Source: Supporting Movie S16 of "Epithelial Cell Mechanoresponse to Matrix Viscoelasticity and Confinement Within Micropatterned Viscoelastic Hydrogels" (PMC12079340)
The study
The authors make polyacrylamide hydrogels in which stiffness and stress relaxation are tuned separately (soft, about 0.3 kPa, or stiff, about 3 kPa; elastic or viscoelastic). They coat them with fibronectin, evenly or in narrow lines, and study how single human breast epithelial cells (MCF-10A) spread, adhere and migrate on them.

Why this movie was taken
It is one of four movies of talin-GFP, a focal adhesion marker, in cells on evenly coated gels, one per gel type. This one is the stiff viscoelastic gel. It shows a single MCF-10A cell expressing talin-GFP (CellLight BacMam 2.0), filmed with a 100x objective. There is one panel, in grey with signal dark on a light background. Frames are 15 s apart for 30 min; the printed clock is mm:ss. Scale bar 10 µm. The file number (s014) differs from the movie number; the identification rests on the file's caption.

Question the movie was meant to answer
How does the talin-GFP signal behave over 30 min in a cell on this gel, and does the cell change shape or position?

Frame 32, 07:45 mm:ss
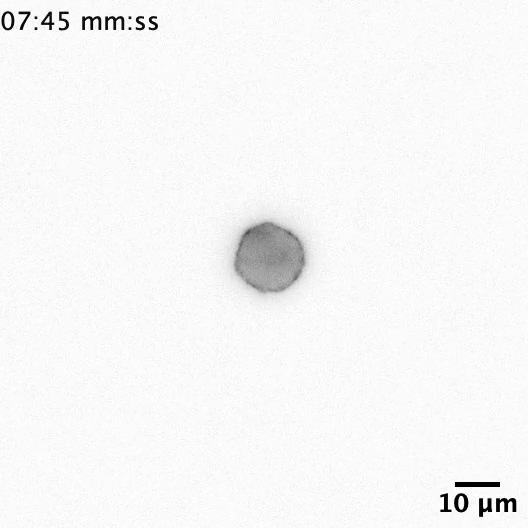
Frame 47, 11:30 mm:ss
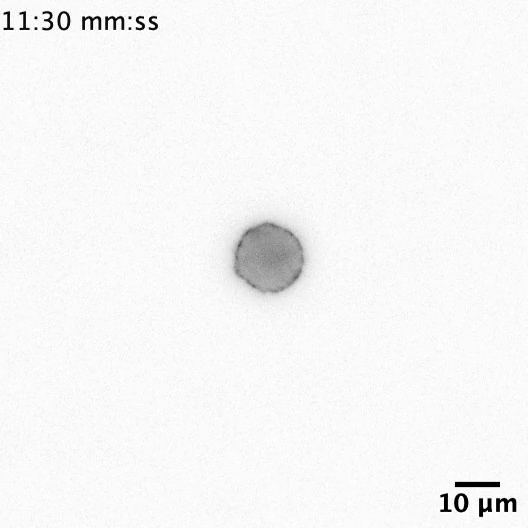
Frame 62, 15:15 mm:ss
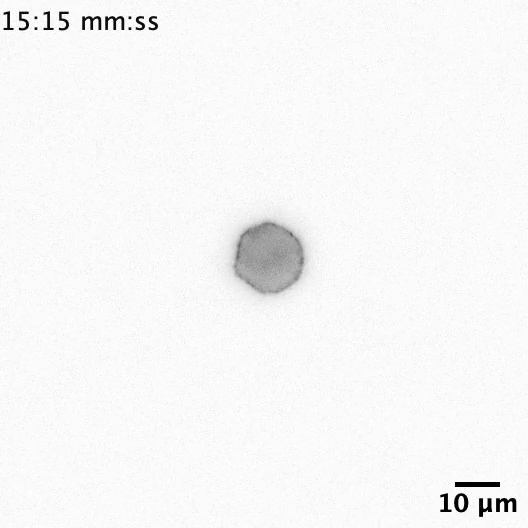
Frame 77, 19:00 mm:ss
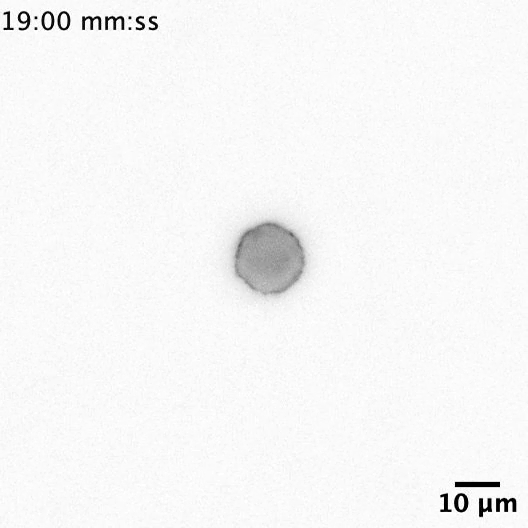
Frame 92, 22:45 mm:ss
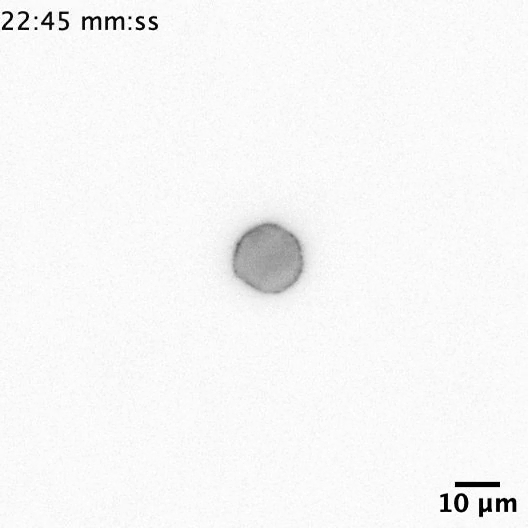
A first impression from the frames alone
One corner of the rounded cell sharpens, blunts and sharpens again at the same site. Seen: the corner emerges near 07:30, is sharp near 15:00, blunts by 19:00, and sharpens again by 22:45-23:30 within a fraction of a micrometre of its earlier site, before fading by about 26:30. Established: cortical tension fluctuations alone have no reason to return to one site. Inference: the cell keeps a local memory there, such as a small contact with fibronectin, an anchored actin node, a retraction-fibre root or a stiff cortical patch. Repeated loading and slipping of one weak contact is what a clutch on a relaxing gel might do. The outline cannot separate these options.

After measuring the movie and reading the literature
A rounded cell's corner sharpens only once
In one round, stationary breast cell, one corner slides about a micrometre, sharpens most strongly around 14 minutes and then relaxes; the reported second sharpening is absent at the corner itself and appears only as a broader change of the surrounding margin.

First, what could not be tested. Whether a contact, an actin node or a clutch holds this corner needs a basal membrane or actin label, beads in the gel, or integrin blocking, none of which exists for this cell. Recurrence across cells cannot be tested either: this is one corner in one cell, and no other talin movie shows a Stiff V cell on uniform gel.

The cell is a disc about 16 um across that barely moves, as the authors report for this gel. Its outline is a soft polygon. Its lower-left corner turns 24 deg more than a circle at 14-15.5 min, 17 deg at 18.5-19.5 and 11 deg at 26-27.5, with frame noise of 1.4 deg. So one sharpening, a blunting and a fading are real.

The corner does not emerge at 07:30. It is present in the first minutes, about 1 um along the margin, and slides into place by about 13 min. With arms up to 3.5 um it stays above 5 deg in 121 of 121 frames; with 5 um arms it drops below that in 7-11 frames, lowest near 28 min. The second sharpening is not found at the corner itself: the angle is flat or slightly lower at 22.5-23.75 than at 18-20 min for 1.5-3.5 um arms, while an added 0.2 um corner is detected and a 0.1 um one is near the limit.

Evidence points the other way too. With 5 um arms turning rises 2.5 deg, or 4.0-4.7 deg in windows chosen to suit the claim, and the tip's reach rises from 0.30 to 0.42 um. Two reach peaks this large occur at 8 of 36 margin sites, so this is not commonplace. The episode accompanies bulging of the left margin and drawing-in of the lower one. I read it as a broad shape change, about 75% likely.

Tip positions at 15 and 23 min agree to 0.12 um, but a corner that remained in between needs no memory to return. The rest of the outline persists as well: with the corner removed, the turning pattern still correlates at 0.55 after 25 min. One round actin-labelled cell on this gel also keeps its polygon, over 2 min only. The corner is not talin-rich, which weakens a large adhesion but excludes neither a fibre root nor a tiny contact.

The nearest paper opened, PMC4167701, already shows local contacts directing repeated edge motion on polyacrylamide. What is left is a description of one slow corner in one cell. Interest is low.

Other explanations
These overlap; probabilities are for each being part of the cause and are judgements. 
(1) Weak contact or retraction-fibre root holding the corner (about 30%). For: late lab tip positions agree to 0.12 um. Against: the tip moved about 1 um earlier; corner talin (0.98-1.13 of interior) is below the rim mean (1.10-1.16) and the upper-left margin (1.14-1.33). Talin scarcity does not exclude a fibre or tiny contact; focal plane unknown. 
(2) Load-and-slip clutch (about 5%). Two reach peaks are compatible, but local angle gives one cycle, and gel displacement and force are untested. 
(3) Disappearance and re-formation at a remembered site (about 5%). Against: present in 121 of 121 frames with 1.5-3.5 um arms; with 5 um arms it drops below 5 deg in 7-11 frames, lowest near 28 min. 
(4) Focus, bleaching or compression (under 10% for the main peak; more possible for the 0.1 um reach rise). Three thresholds agree; detrended focus correlation 0.01. Raw stack unavailable. 
(5) Slow, unanchored cortical shape change (about 50%). For: persistence of the rest of the outline. Fast memoryless noise alone is disfavoured by the rotated-copy test.

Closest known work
Nearest opened: PMC4167701 (passages): on FN-coated glass or 7.4 kPa PAA, filopodia adhesions stabilise the fibroblast lamellipodium and enable local protrusion-retraction. Same: a local contact can fix where an edge moves. Differs: spreading cells, integrin marker, filopodia seen, cycles of about a minute and 1.3 um; here one slow change of about 0.3 um with no visible contact. 
PMC2581916 (passages): edge-velocity maps of isotropically spreading fibroblasts; local periodic contraction beside quiescent regions. Differs: actively spreading cells, 2 s frames. 
PMC10482382 (passages): focal adhesions at convex, actin cables at concave edges of MDCK colonies. Differs: colonies; this corner is not talin-rich. 
PMC12079340 (opened): the source; round cell, stationary adhesions. 
PMC5532237 and PMC12848116: abstract openings only; bleb sites from contour geometry, and adhesion dynamics on viscoelastic substrates. 
Left as new: only a description of one corner in one cell.

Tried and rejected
Second local sharpening: not found at 1.5-3.5 um arms; a 0.2 um injected corner was found, a 0.1 um one is near the limit. Wide-arm turning and reach do rise (kept as adverse evidence). Talin marking curvature: correlation 0.05 over the rim. Focus: detrended correlation 0.01. A dip near 12.5 min in 2.5 um turning was not counted as a cycle: it coincides with an outline bump near 170 deg and the 1.5 um measure does not match it; counting it would give two early angular peaks, at 11 and 14.5 min, not the claimed one at 23. Peak counts in S13-S15 were rejected as a null because shape and motion differ. My S10 scale readout in a check (152 px) caught the lettering, not the bar (about 94 px by eye), so its lengths are wrong and its arms are really about 4 um; only its persistence is used. My earlier statement that repeated turning peaks are common rested on a lenient 2.5 deg threshold: 31 of 36 sites fall to 4 of 36 at 6 deg.

